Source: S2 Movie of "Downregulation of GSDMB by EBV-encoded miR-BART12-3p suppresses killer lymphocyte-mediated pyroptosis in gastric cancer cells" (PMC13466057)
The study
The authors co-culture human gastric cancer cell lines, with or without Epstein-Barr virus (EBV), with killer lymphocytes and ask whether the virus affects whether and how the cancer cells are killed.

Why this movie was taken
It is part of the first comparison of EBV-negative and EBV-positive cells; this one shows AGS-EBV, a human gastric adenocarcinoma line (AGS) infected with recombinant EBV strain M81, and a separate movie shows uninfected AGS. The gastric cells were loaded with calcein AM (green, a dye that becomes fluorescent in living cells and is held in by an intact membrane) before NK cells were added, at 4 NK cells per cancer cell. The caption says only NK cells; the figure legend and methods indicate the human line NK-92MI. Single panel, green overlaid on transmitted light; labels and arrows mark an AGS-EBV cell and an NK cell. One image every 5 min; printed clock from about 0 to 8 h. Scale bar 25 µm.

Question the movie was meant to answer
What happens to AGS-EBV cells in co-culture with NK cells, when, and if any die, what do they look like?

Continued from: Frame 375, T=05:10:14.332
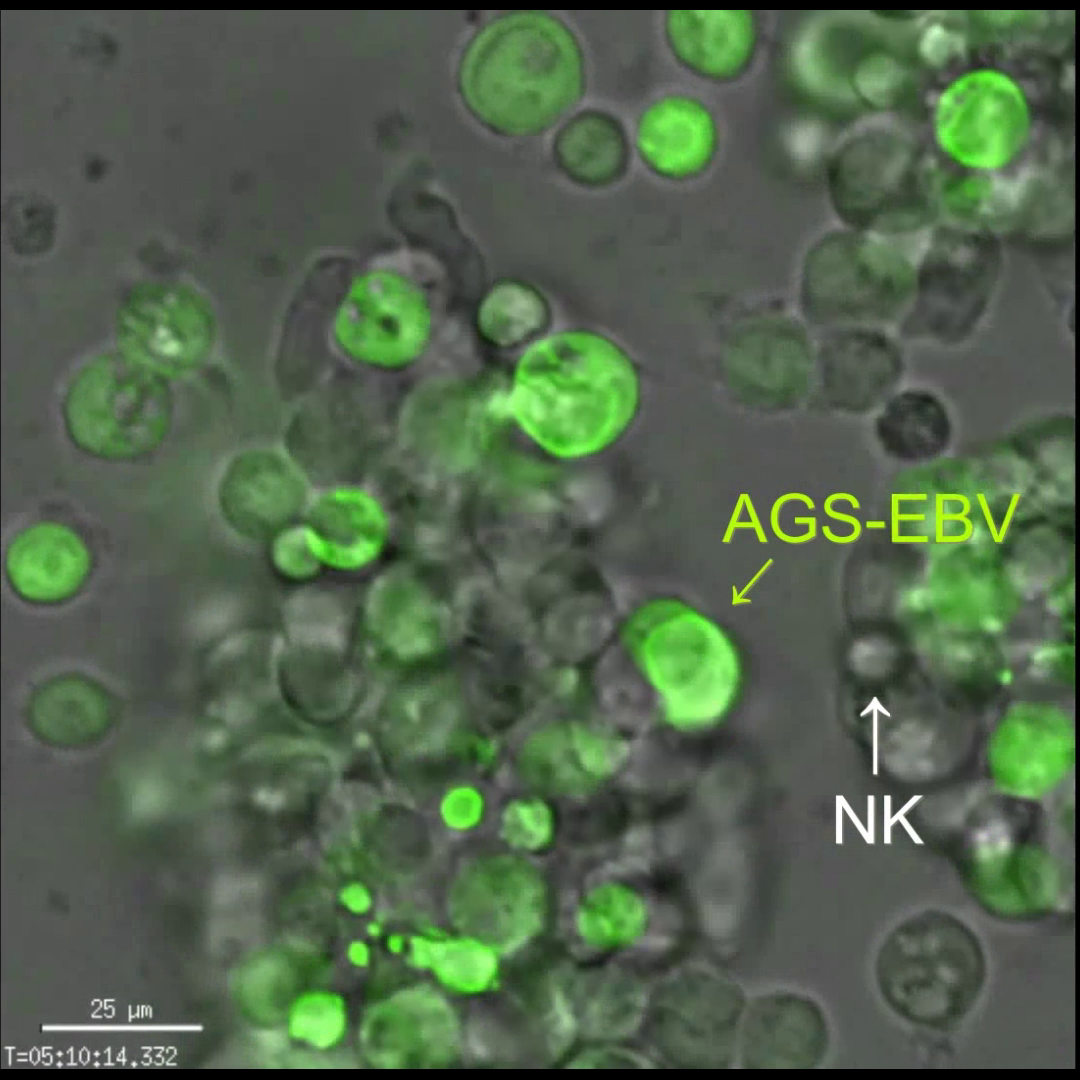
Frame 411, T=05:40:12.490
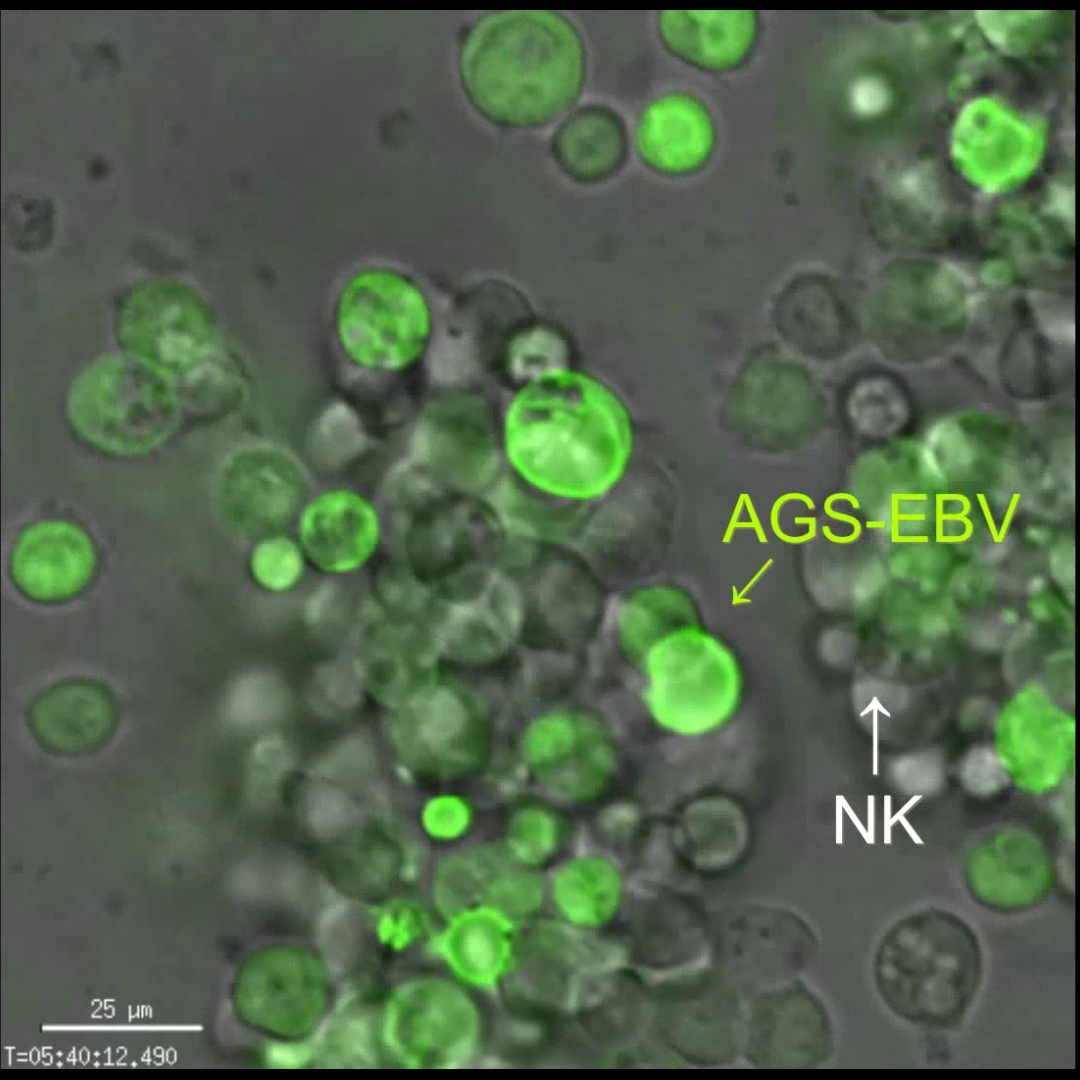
Killing remains slow, and the marked AGS-EBV cell again recovers from deformation without losing calcein. Its flank is hollowed beside an unlabelled cell at 5:30, but it is round by 5:40. Its dim cap is now a distinct rounded body about 12 µm across with its own edge, so an overlapping neighbour explains it better than the broad bleb I considered.

The apoptotic remains are still being remodelled more than three hours after the early deaths. Their bead string draws into branched, calcein-filled strands by 5:30. By 5:40 a knobbed clump lies apart from a main body with a bright shell around a rounded interior. Membrane tethers pinching and resealing would fit, as would crawling neighbours stretching fragments around another cell. The nearby smooth fragment is pulled angular, then springs back to a sphere, consistent with a sealed membrane under tension.

In the far upper cluster, a bright target stays angular from 5:15 and is uneven by 5:40. Early contraction or crowding could explain this; its dye is retained.

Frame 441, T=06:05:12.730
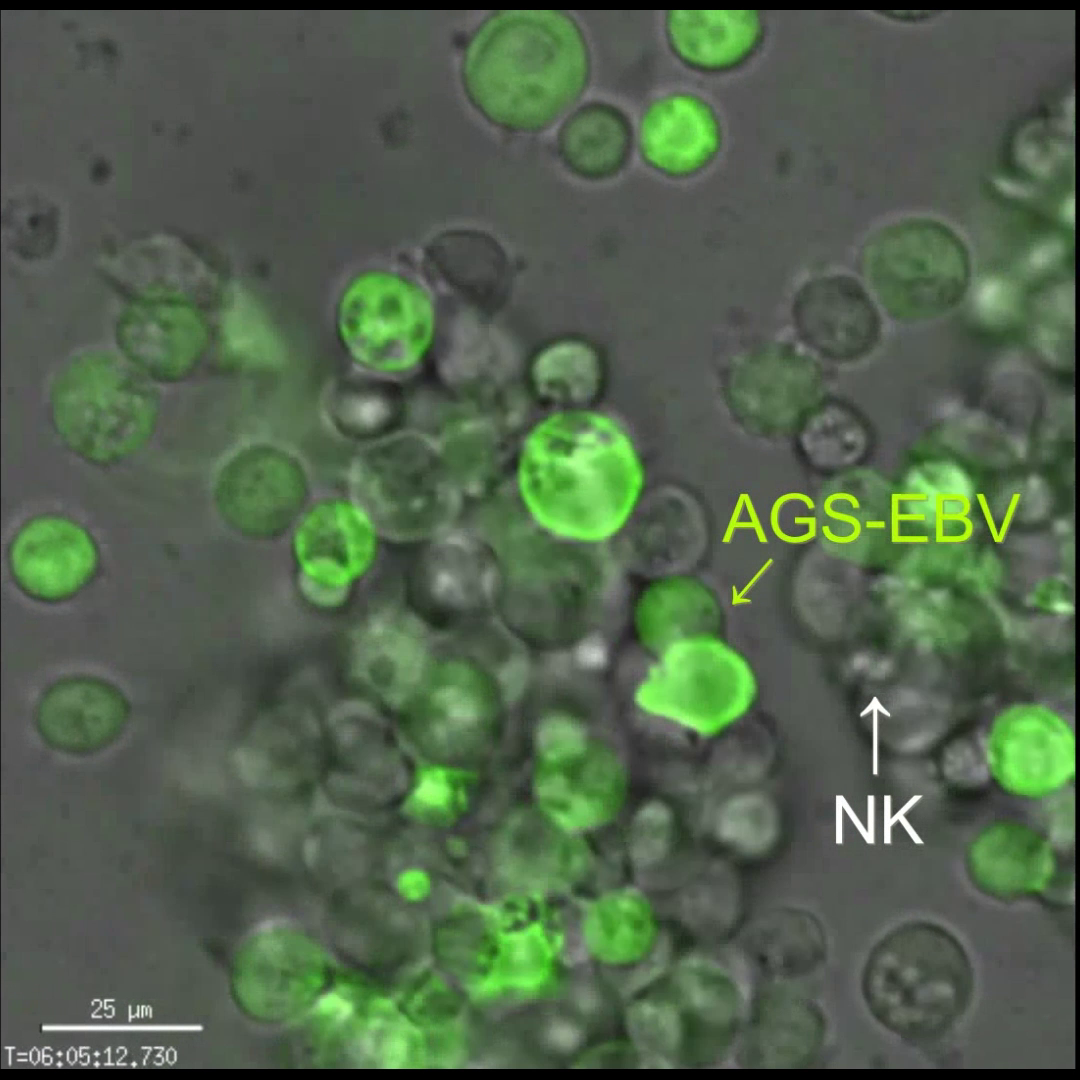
The marked AGS-EBV cell is under renewed mechanical stress but still holds calcein. It is notched at 5:45, angular with several corners through 5:55, nearly round at 6:00 and drawn to a blunt point toward the unlabelled cells by 6:05. Neighbours probably tug its cortex. Early contraction is possible, but neither blebbing nor dye loss follows. Its dim companion stays a separate sphere, supporting overlap over a bleb.

The apoptotic remains keep breaking up. The main body is compact until 5:55, then sheds beads and becomes a ragged, stretched mass with dark gaps by 6:05, while the separate clump merges with it or is hidden. The smooth fragment is squeezed at 5:45; a ragged piece and a small sphere later lie nearby, probably from splitting, although other fragments could have moved in.

The rimmed target is pulled to a point at 5:55, then rounds up, dye retained. The uneven far target leaves view, so its fate is unknown. Ragged bright material at the lower edge could be another death or drifting remains.

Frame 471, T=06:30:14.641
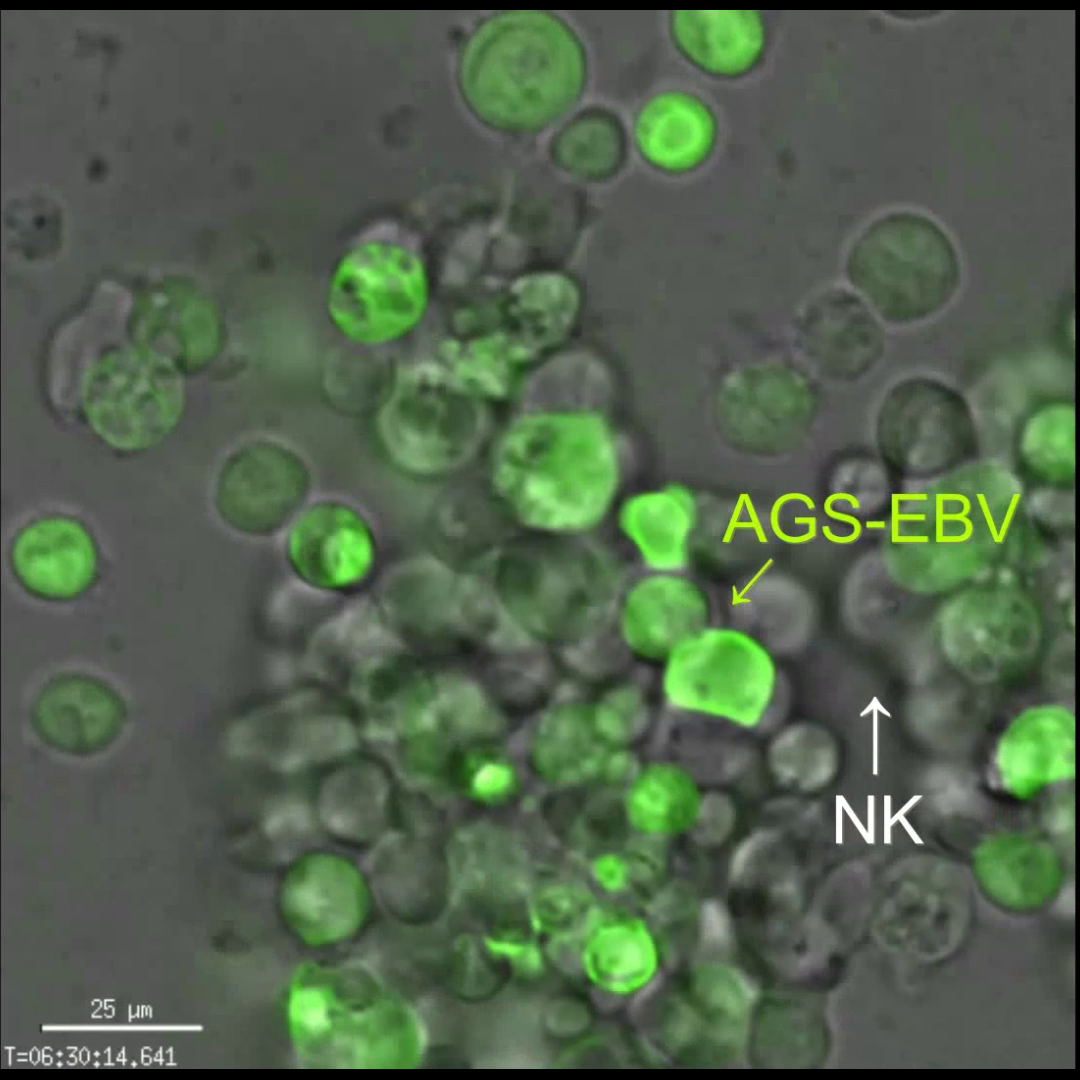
The old apoptotic remains are drawn out and loosened, while a possible new fragmentation starts beside the rimmed target. The ragged mass opens around dark gaps at 6:10, becomes strand-like by 6:15 to 6:20, and by 6:30 thin calcein-filled strands lie beside a bright-shelled round body; that body may be fragments wrapped around a cell or a target newly in focus. A nearby sealed sphere travels about 30 µm without losing dye, a pace that fits transport by crawling lymphocytes.

Calcein-rich material appears under the rimmed target's edge at 6:20, is uneven at 6:25, and is a notched body about 11 µm wide by 6:30, with ragged pieces on the opposite side. The rimmed cell is dimmer and blurred but still about 19 µm across. It may have shed a large bleb, or its hidden partner may be emerging, perhaps dying.

The marked AGS-EBV cell is notched, nearly round by 6:20, then angular again, still calcein-bright, so neighbours continue to deform it without breaching its membrane.

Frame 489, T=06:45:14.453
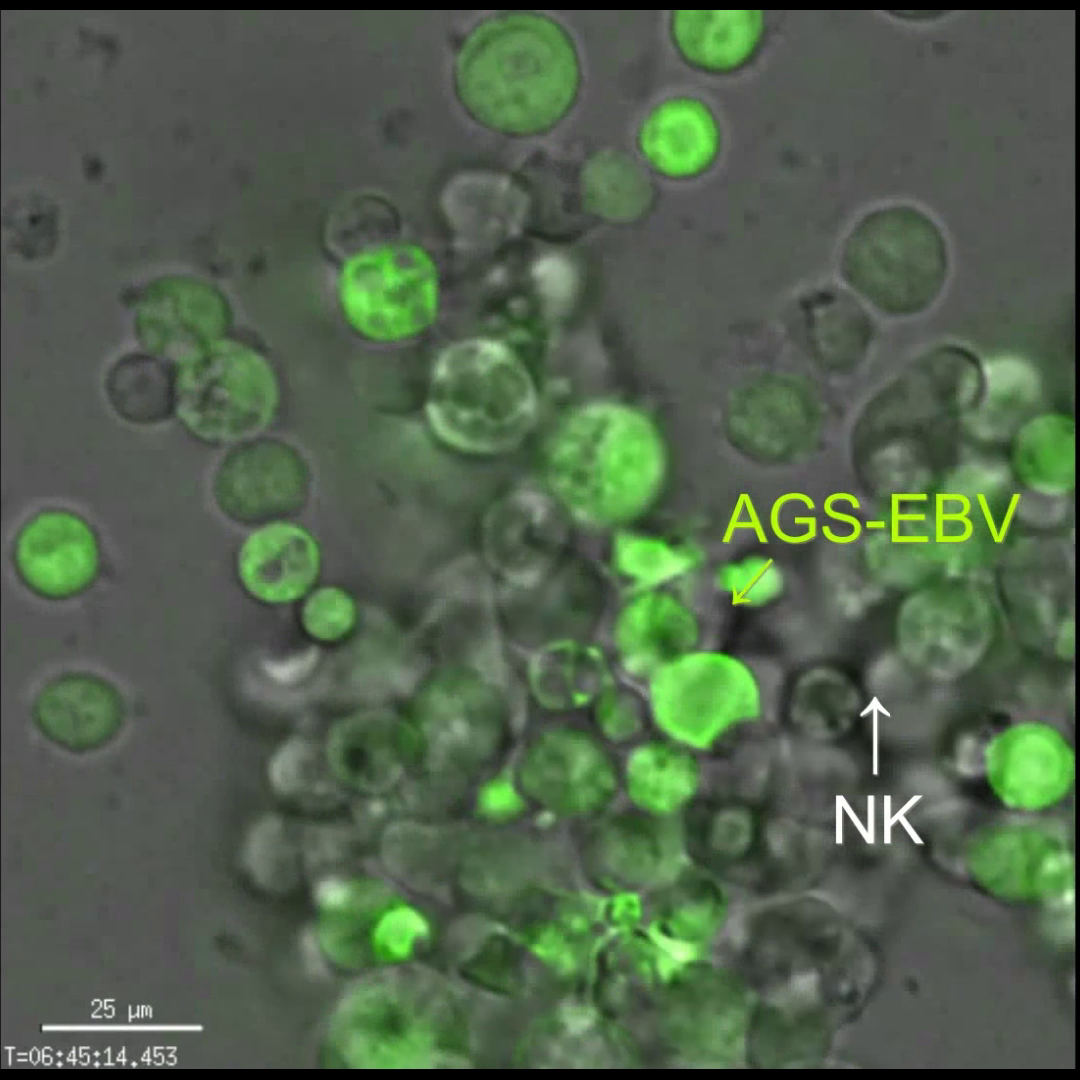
The body that emerged beside the rimmed target now comes apart, which makes a further apoptosis-like death likely; I will call it the fourth victim of the main cluster. It is compact and notched at 6:35, drawn into a blurred, calcein-filled band by 6:40, and by 6:45 a ragged piece and a rounder one lie about 15 µm apart, both holding dye. Apoptotic fission would do this, though a crawling neighbour could have stretched it. The rimmed target, speckled with small dye-poor spots that may be vacuoles, stays round and bright, so a separate hidden partner fits better than a large bleb shed by it.

The old remains' bright-shelled body turns lumpy by 6:35 and merges into a network of strands and beads, favouring wrapped fragments over an intact target.

The marked AGS-EBV cell rounds up, then gains a concave notch against unlabelled cells, its calcein retained. Near the cluster's outer edge, the small dye-filled sphere that has long accompanied a vacuolated target re-emerges from beneath it, and both keep their dye. The sphere is probably a small neighbouring cell or an old sealed fragment rather than a fresh bleb.

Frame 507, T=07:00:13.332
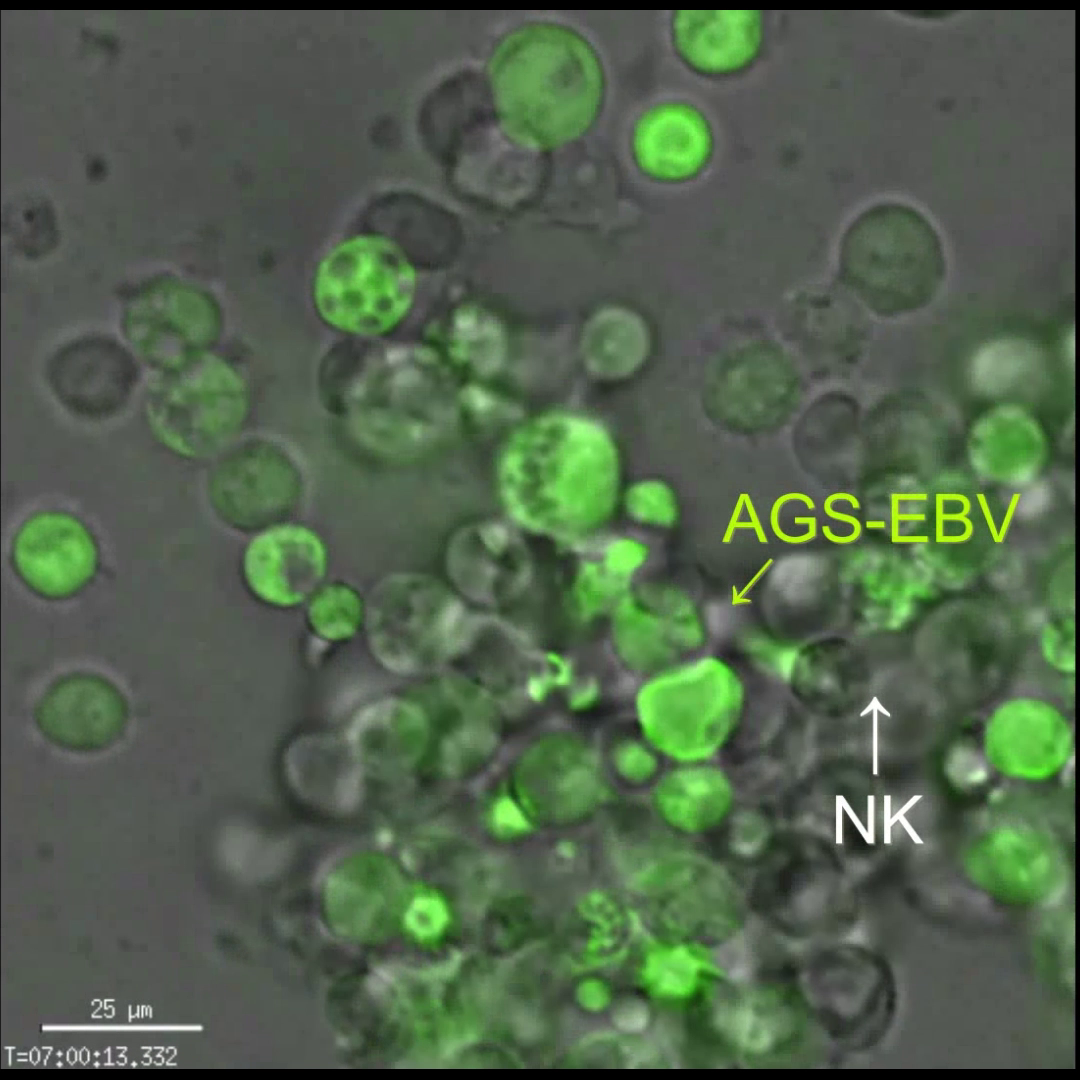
Fragmentation continues at several sites while most intact targets keep their dye. The likely fourth victim's remains divide again: the ragged piece is compact at 6:50, stretched by 6:55 and double by 7:00, with a separate dye-filled sphere about 7 µm wide nearby. Its rounder companion reaches a dark, unlabelled cell by 6:55 and by 7:00 is drawn into a streak whose bright end lies on that cell's surface, so the cell is probably pulling on a sealed fragment. The rimmed target survives beside the ragged piece, its vacuole-like spots in focus again.

Behind the marked AGS-EBV cell, a lacy calcein shell about 12 µm wide breaks into beads by 6:50 and small curved pieces by 7:00. A heavily vacuolated target may have collapsed, but older fragments wrapped around an unlabelled cell would also come apart this way. Speckled calcein in the far group beyond it could be another death or material newly in focus.

The marked cell loses its notch by 6:50 but stays angular and bright, so neighbours still press it without breaching it. Unlabelled cells, probably NK, gather against a large target at the top, which also keeps its dye.

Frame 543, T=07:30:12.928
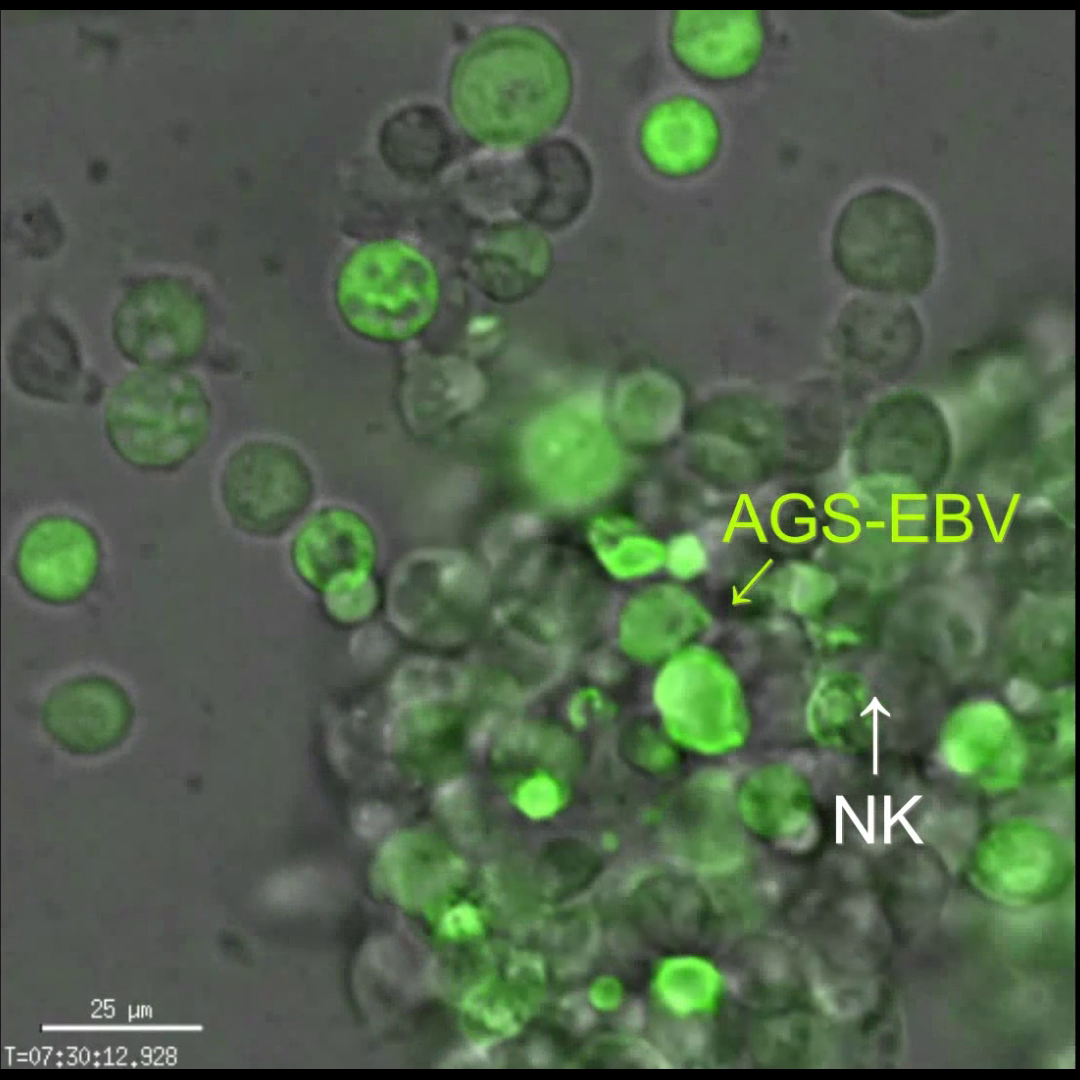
Calcein-filled debris is now passing to an unlabelled cell, while the marked AGS-EBV cell still resists lysis. At 7:00 a bright streak lies against a dark cell about 11 µm across, next to the NK arrow. By 7:10 curved calcein pieces outline that cell, and a patchy ring persists to 7:30. If it is an NK cell, it has probably gathered sealed fragments on its surface, although trogocytosis, engulfment or overlap remain possible. This strengthens my earlier reading that bright shells can be debris wrapped around other cells.

The marked cell is squared at 7:10, many-cornered at 7:15, elongated by 7:20 and smoother by 7:30, all without blebbing or dye loss. A bright target beyond it recovers from a deep notch, again favouring pressure over death.

The likely fourth victim's ragged piece compacts into a hollow body, then becomes lacy again by 7:25, its membranes still largely sealed. The rimmed target keeps its dye; its spots vanish as it blurs, so focus explains their loss.

